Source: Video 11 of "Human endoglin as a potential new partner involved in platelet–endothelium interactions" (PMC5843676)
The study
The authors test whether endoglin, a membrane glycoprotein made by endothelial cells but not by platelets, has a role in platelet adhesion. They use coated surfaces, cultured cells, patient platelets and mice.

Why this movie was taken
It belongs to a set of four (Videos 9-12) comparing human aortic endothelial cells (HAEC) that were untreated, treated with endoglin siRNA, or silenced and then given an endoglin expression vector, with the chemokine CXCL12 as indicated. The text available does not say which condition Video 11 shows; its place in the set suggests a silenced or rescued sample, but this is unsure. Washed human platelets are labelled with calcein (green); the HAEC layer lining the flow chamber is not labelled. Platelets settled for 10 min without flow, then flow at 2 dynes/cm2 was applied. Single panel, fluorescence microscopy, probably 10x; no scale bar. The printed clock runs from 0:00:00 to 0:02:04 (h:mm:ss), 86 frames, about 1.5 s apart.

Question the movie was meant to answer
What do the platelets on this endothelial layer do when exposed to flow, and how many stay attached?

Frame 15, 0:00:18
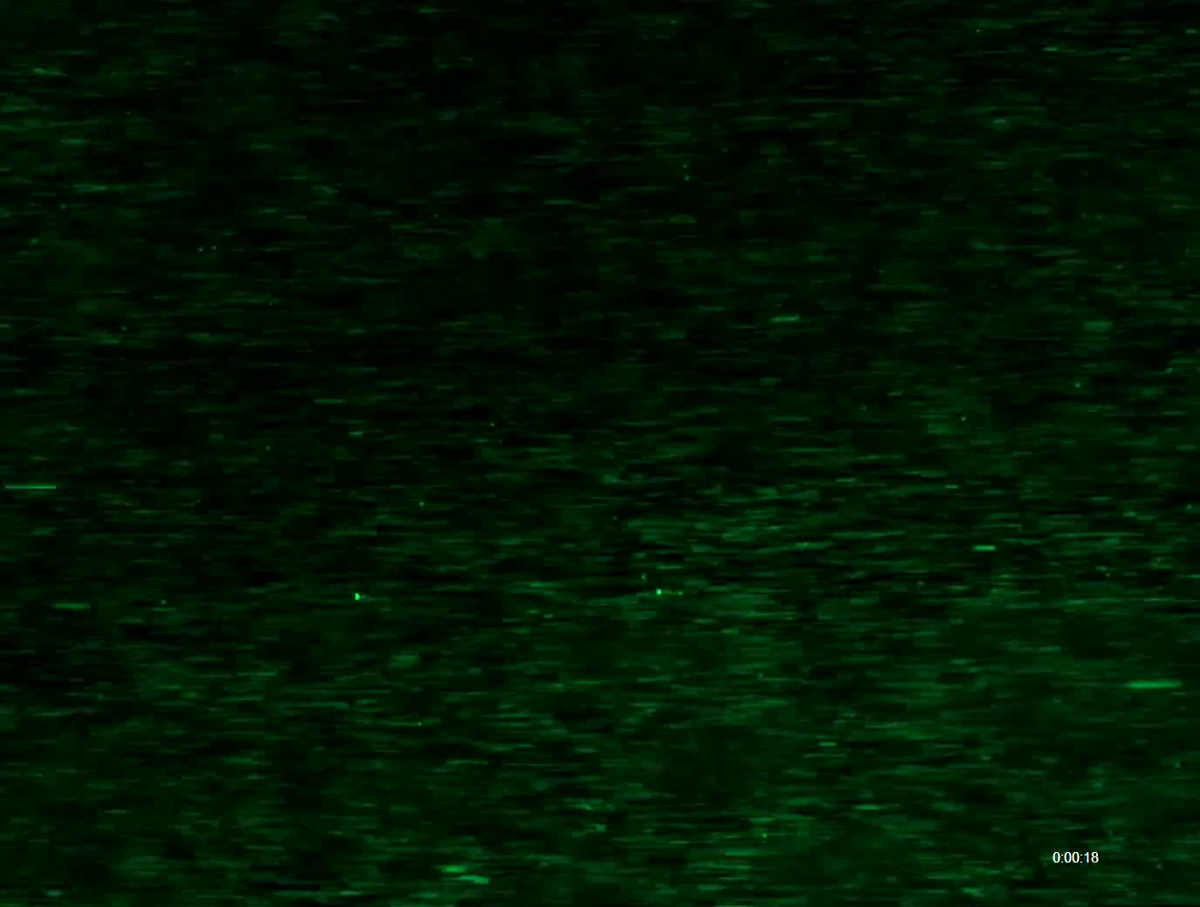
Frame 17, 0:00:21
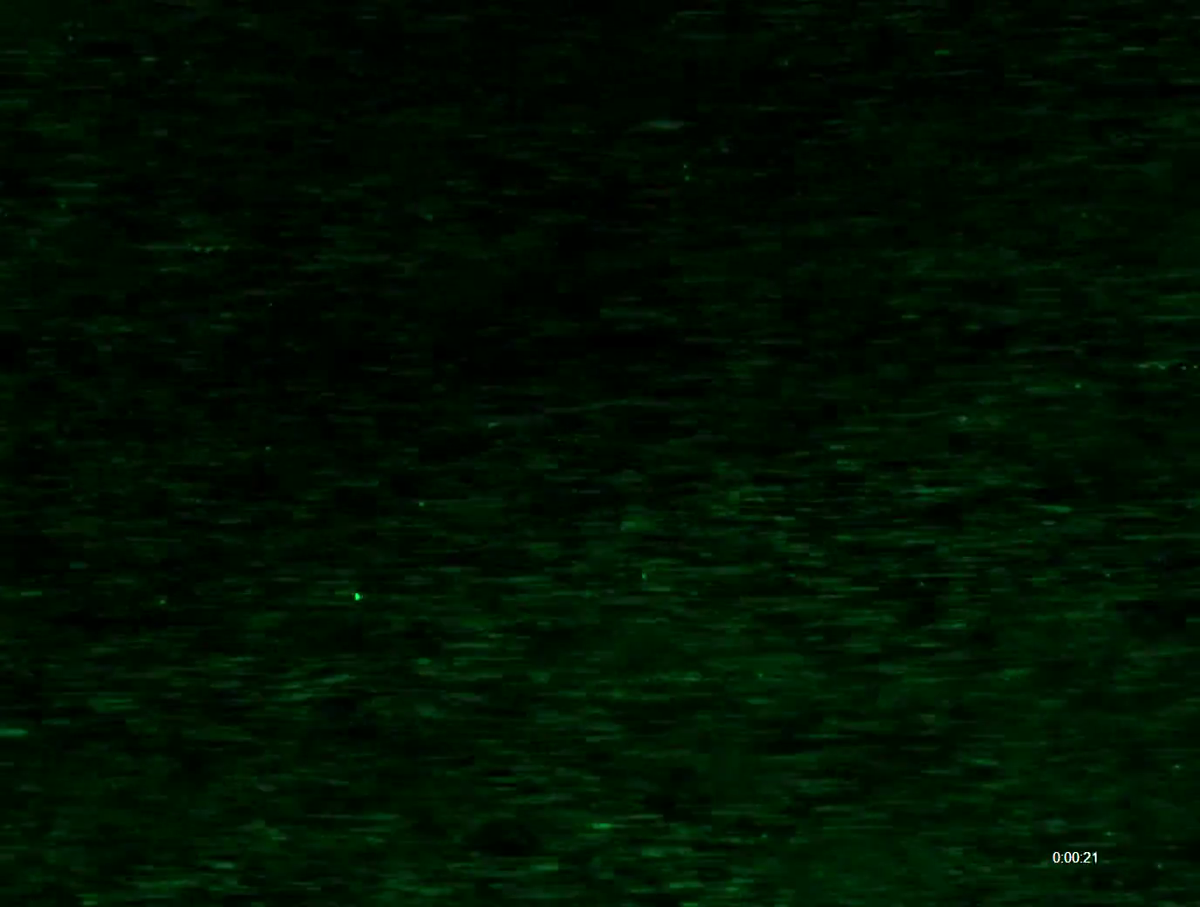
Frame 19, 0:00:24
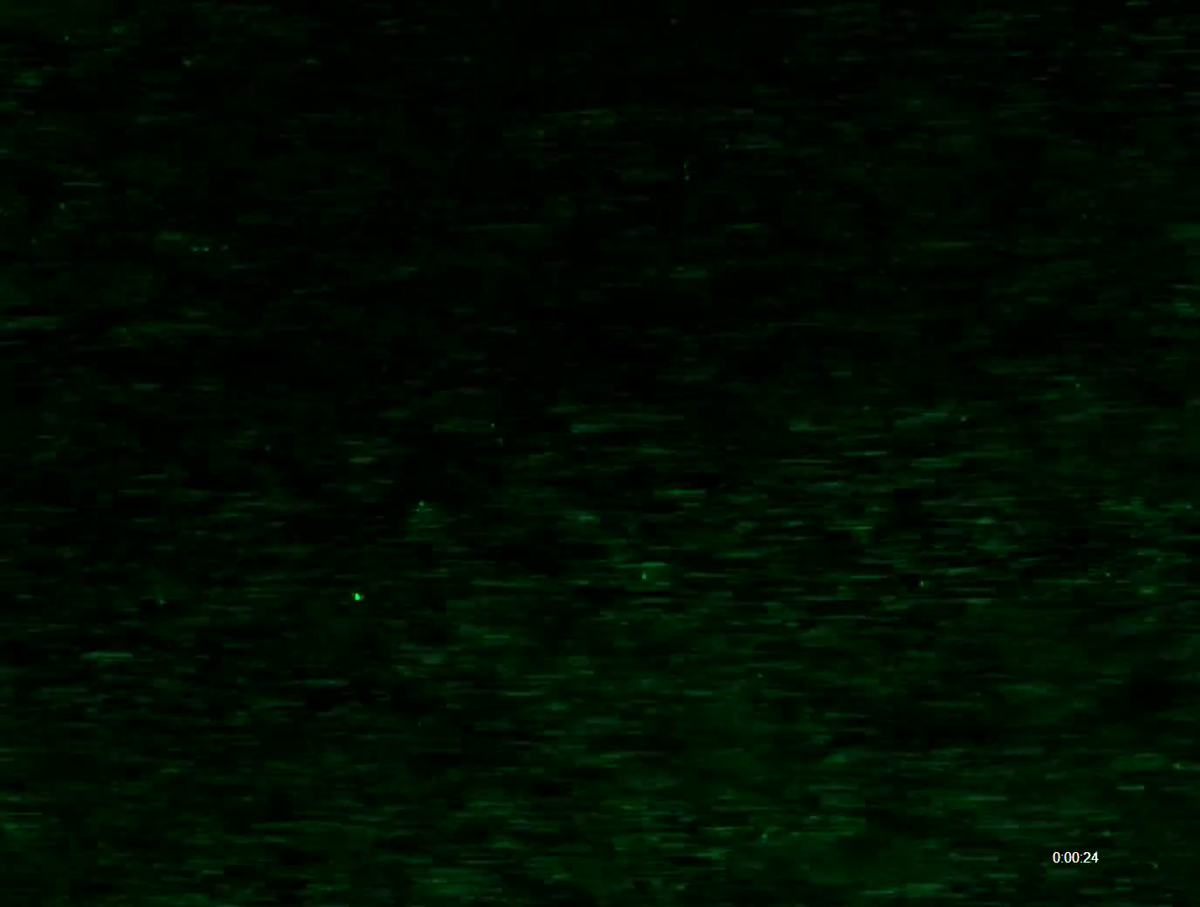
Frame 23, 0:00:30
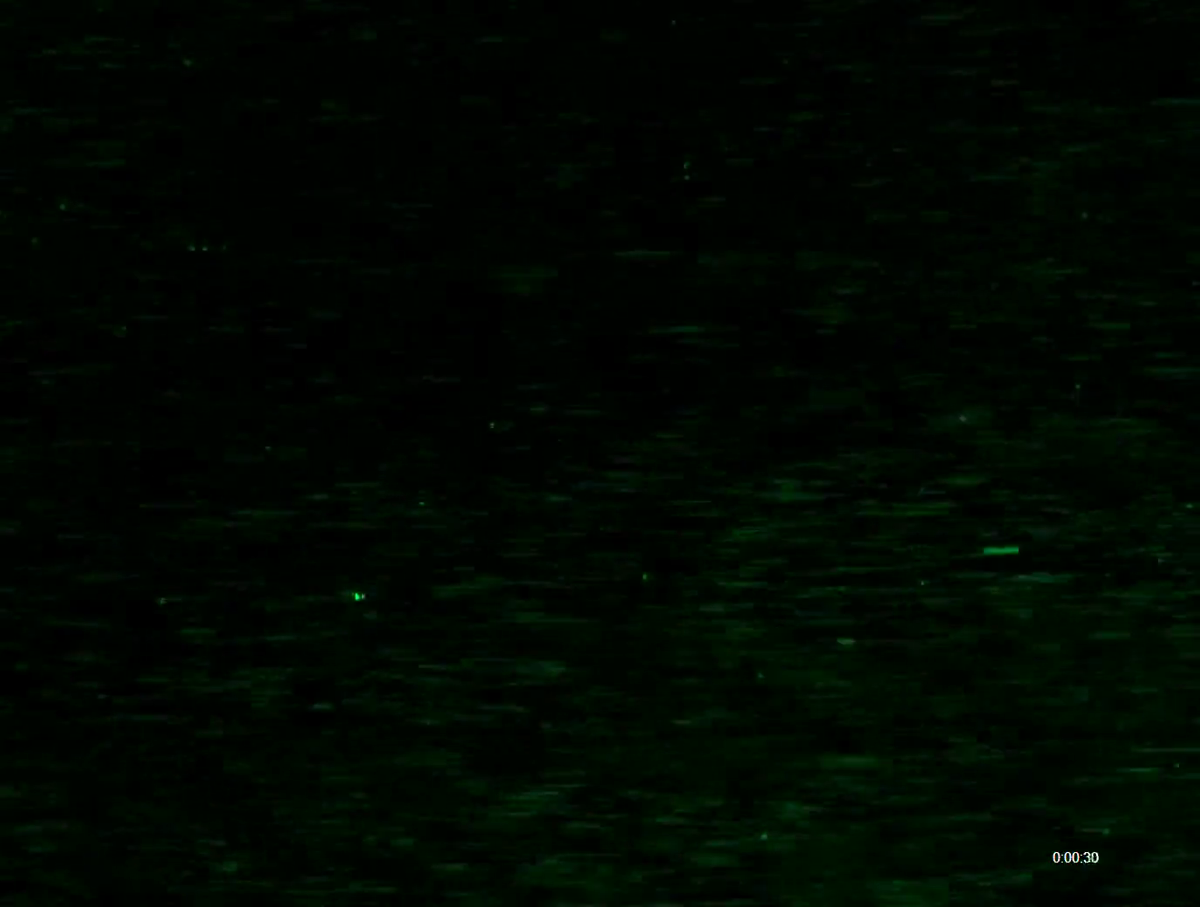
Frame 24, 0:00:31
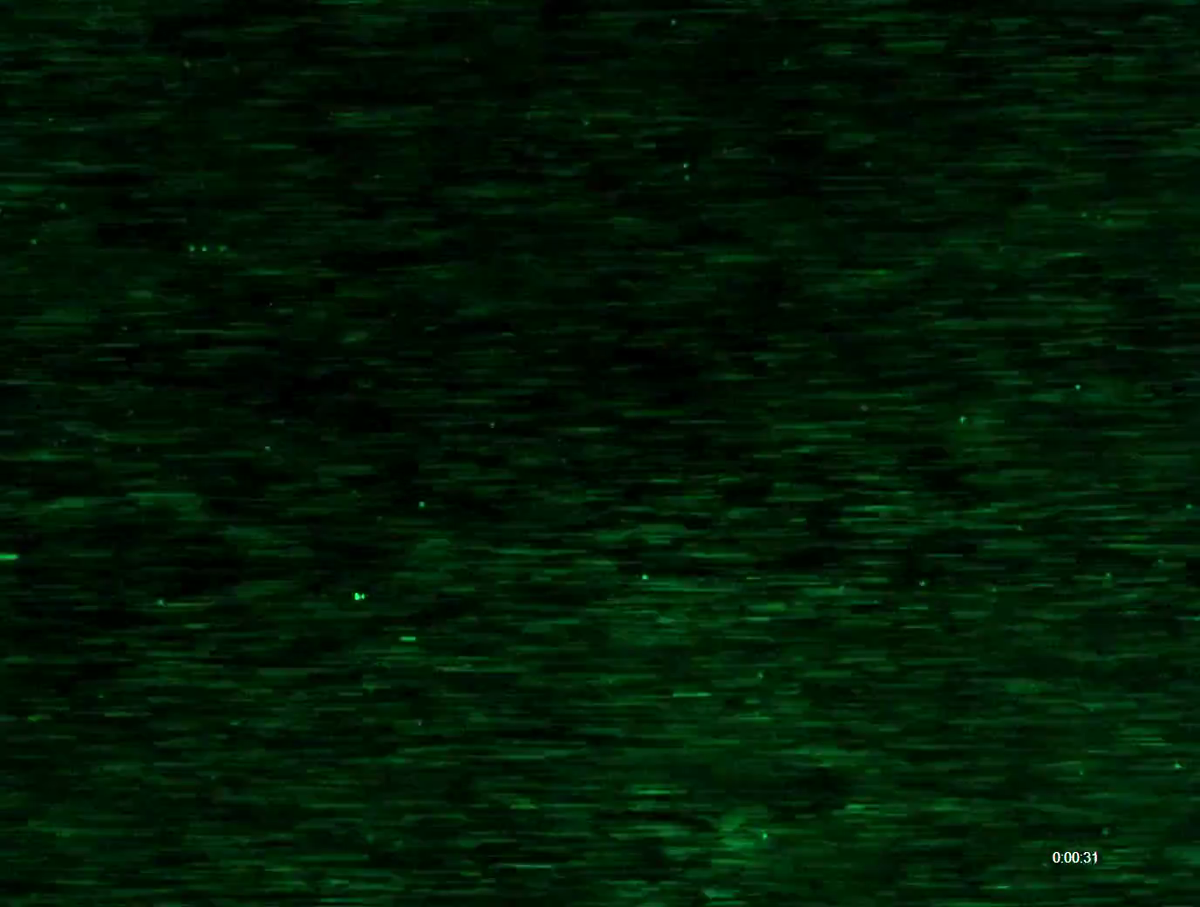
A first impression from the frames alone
Flow-aligned row of platelets slips as a unit, exchanges members and lasts about 105 seconds. Seen: two faint points become three along the flow, creep together, shift as a set by about two platelet widths at 0:00:40 while neighbouring held platelets stay, gain an upstream member by 0:00:52, lose the foremost just after 0:00:55, and end as a nearly continuous line. Known: anchored von Willebrand factor strings on activated endothelium bind platelets in flow-aligned rows. Inference: a shared tether carries these platelets and pays out under drag. The slip followed by renewed hold is the least expected part, because it implies re-anchoring or slack being taken up. Nothing labels a string, and a clump drawn out by drag remains possible.

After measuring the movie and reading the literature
Platelet row creeps, jumps once, then holds
In one movie of endoglin-silenced endothelium a few platelets stay lined up with the flow, creep, jump once and then hold; two similar rows on untreated endothelium suggest a known kind of sticky thread, probably von Willebrand factor (not labelled here), and give no reason to link the rows to endoglin loss.

Two limits come first. Nothing labels the tether, and no blocking test can be run on these files, so the molecule is untested. And the most surprising part, a slip of the whole row downstream, rests on one jump that the pixels do not resolve.

The row itself is real. In Video 11 (endoglin-silenced HAEC with CXCL12) two to four platelets lie along the flow from about frame 15 to the last frame. Of 26 other held platelets, 25 move 1 px or less when the row jumps. The new member at 0:52, the loss of the foremost after 0:55 and the later hold are confirmed.

The caption gives flow as left to right. At flow onset the carpet moves left in Videos 12 and 9 (2 of 4 movies; 10 and 11 were unresolved), so leftward creep is probably downstream. The leading platelet creeps fastest and only the leading gap widens. That argues against a rigid unit but does not show uniform stretch. At frames 29-30 either three beads move 11 px downstream, or two move 5-8 px upstream with one lost and a faint one gained. Spacing supports the first, brightness the second; correlation ties at 0.68 and 0.64.

Untreated HAEC (Video 9) carries two rows, one of about six beads gathered within seconds. In the other, leaders vanish at frames 40-41 and two beads appear 8 px upstream while the rear one stays. This suggests elastic recoil, but in one event with inferred identities; nearest-peak matching gives 5 px the other way. Video 10 shows no flow-aligned excess. Video 12 is not cleanly negative: pairs 13 against 5, and one slanted row in one window. So there are three clear rows in two of four movies, and nothing ties them to endoglin loss.

A von Willebrand factor string is the best explanation (about 65%). The authors show fibril-like VWF on HAEC and suggest that released VWF explains residual binding, but Fig. 3c plots only total fluorescence. Platelet-decorated strings at 2.5 dyn/cm2 are published (PMC5006059). A drawn-out clump, or platelets creeping along a fixed fibre, remains possible.

Conclusion: a known kind of structure in a new setting. What may be new is the second-scale jump and hold, seen once here with an unresolved direction, plus one probable recoil in Video 9. Labelled VWF, GPIb blockade or ADAMTS13, filmed faster than 10 frames per second, would decide.

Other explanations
1. Clump drawn out by drag, or platelet membrane tethers (about 10%). For: V11 row ends nearly continuous; the V9 row of frames 78-84 starts around one bright spot. Against: separated beads and gaps kept for tens of seconds.
2. Separate platelets creeping or held along a fixed matrix fibre or cell border (about 8%). For: nearly fixed after frame 41; the source calls its VWF fibrils ECM-associated; some single platelets also creep. Against: simultaneous jump of all visible beads.
3. Chance alignment (about 2%). Against: flow-aligned excess in V11 and V9.
4. Drift, focus or codec (about 2%). Against: reference spots still. Frames 1-3 are duplicates and frame 24 is a bright exposure, but not at the jump; high-frequency content shows no step at frame 30, unlike frames 39, 51, 63 and 75.
Separate question, effect of endoglin silencing: not supported. Rows occur on untreated HAEC; with one movie per condition an effect on frequency cannot be tested.

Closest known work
Nearest, PMC5006059 (opened): washed platelets on stimulated HUVEC at 2.5 dyn/cm2; platelet-decorated VWF strings tens to hundreds of microns long. Same geometry and similar shear; differs in histamine stimulation, HUVEC, and no bead dynamics in the passages read.
PMC7197795 (opened): GPIb-bead-decorated VWF strings on HUVEC at 5 dyn/cm2; minor detachment without ADAMTS13 put down to mechanical disruption of attachment; 36 s sampling.
PMC4522708 (opened): platelets in buffer bind preformed VWF strands, 15 min, minimal breakage.
PMC8652131 (opened): string number, length and platelet recruitment, fixed endpoints.
PMC3612042 (opened): ULVWF strings anchored to HUVEC, staining.
PMC5567343 (abstract opening only): reversible extension of VWF under flow.
Left as possibly new: the second-scale creep, jump and hold of a platelet row on HAEC not treated with a secretagogue, from one V11 jump and one V9 event.

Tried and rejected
Stage drift: rejected with 26 reference spots. Duplicate frames and exposure spike: present, not at the jump. First batch tracker gave no output, unused. Flow direction from the V11 and V10 carpets: failed; V12 and V9 give leftward. Rigid-unit motion throughout: rejected, the lead gap widens. Uniform stretch of the whole row: not shown, only the lead gap widens. Unique assignment of the V11 jump: failed, spacing and brightness conflict and correlation ties. Video 12 as a clean negative: withdrawn. Endoglin-specific reading: not supported, Video 9.

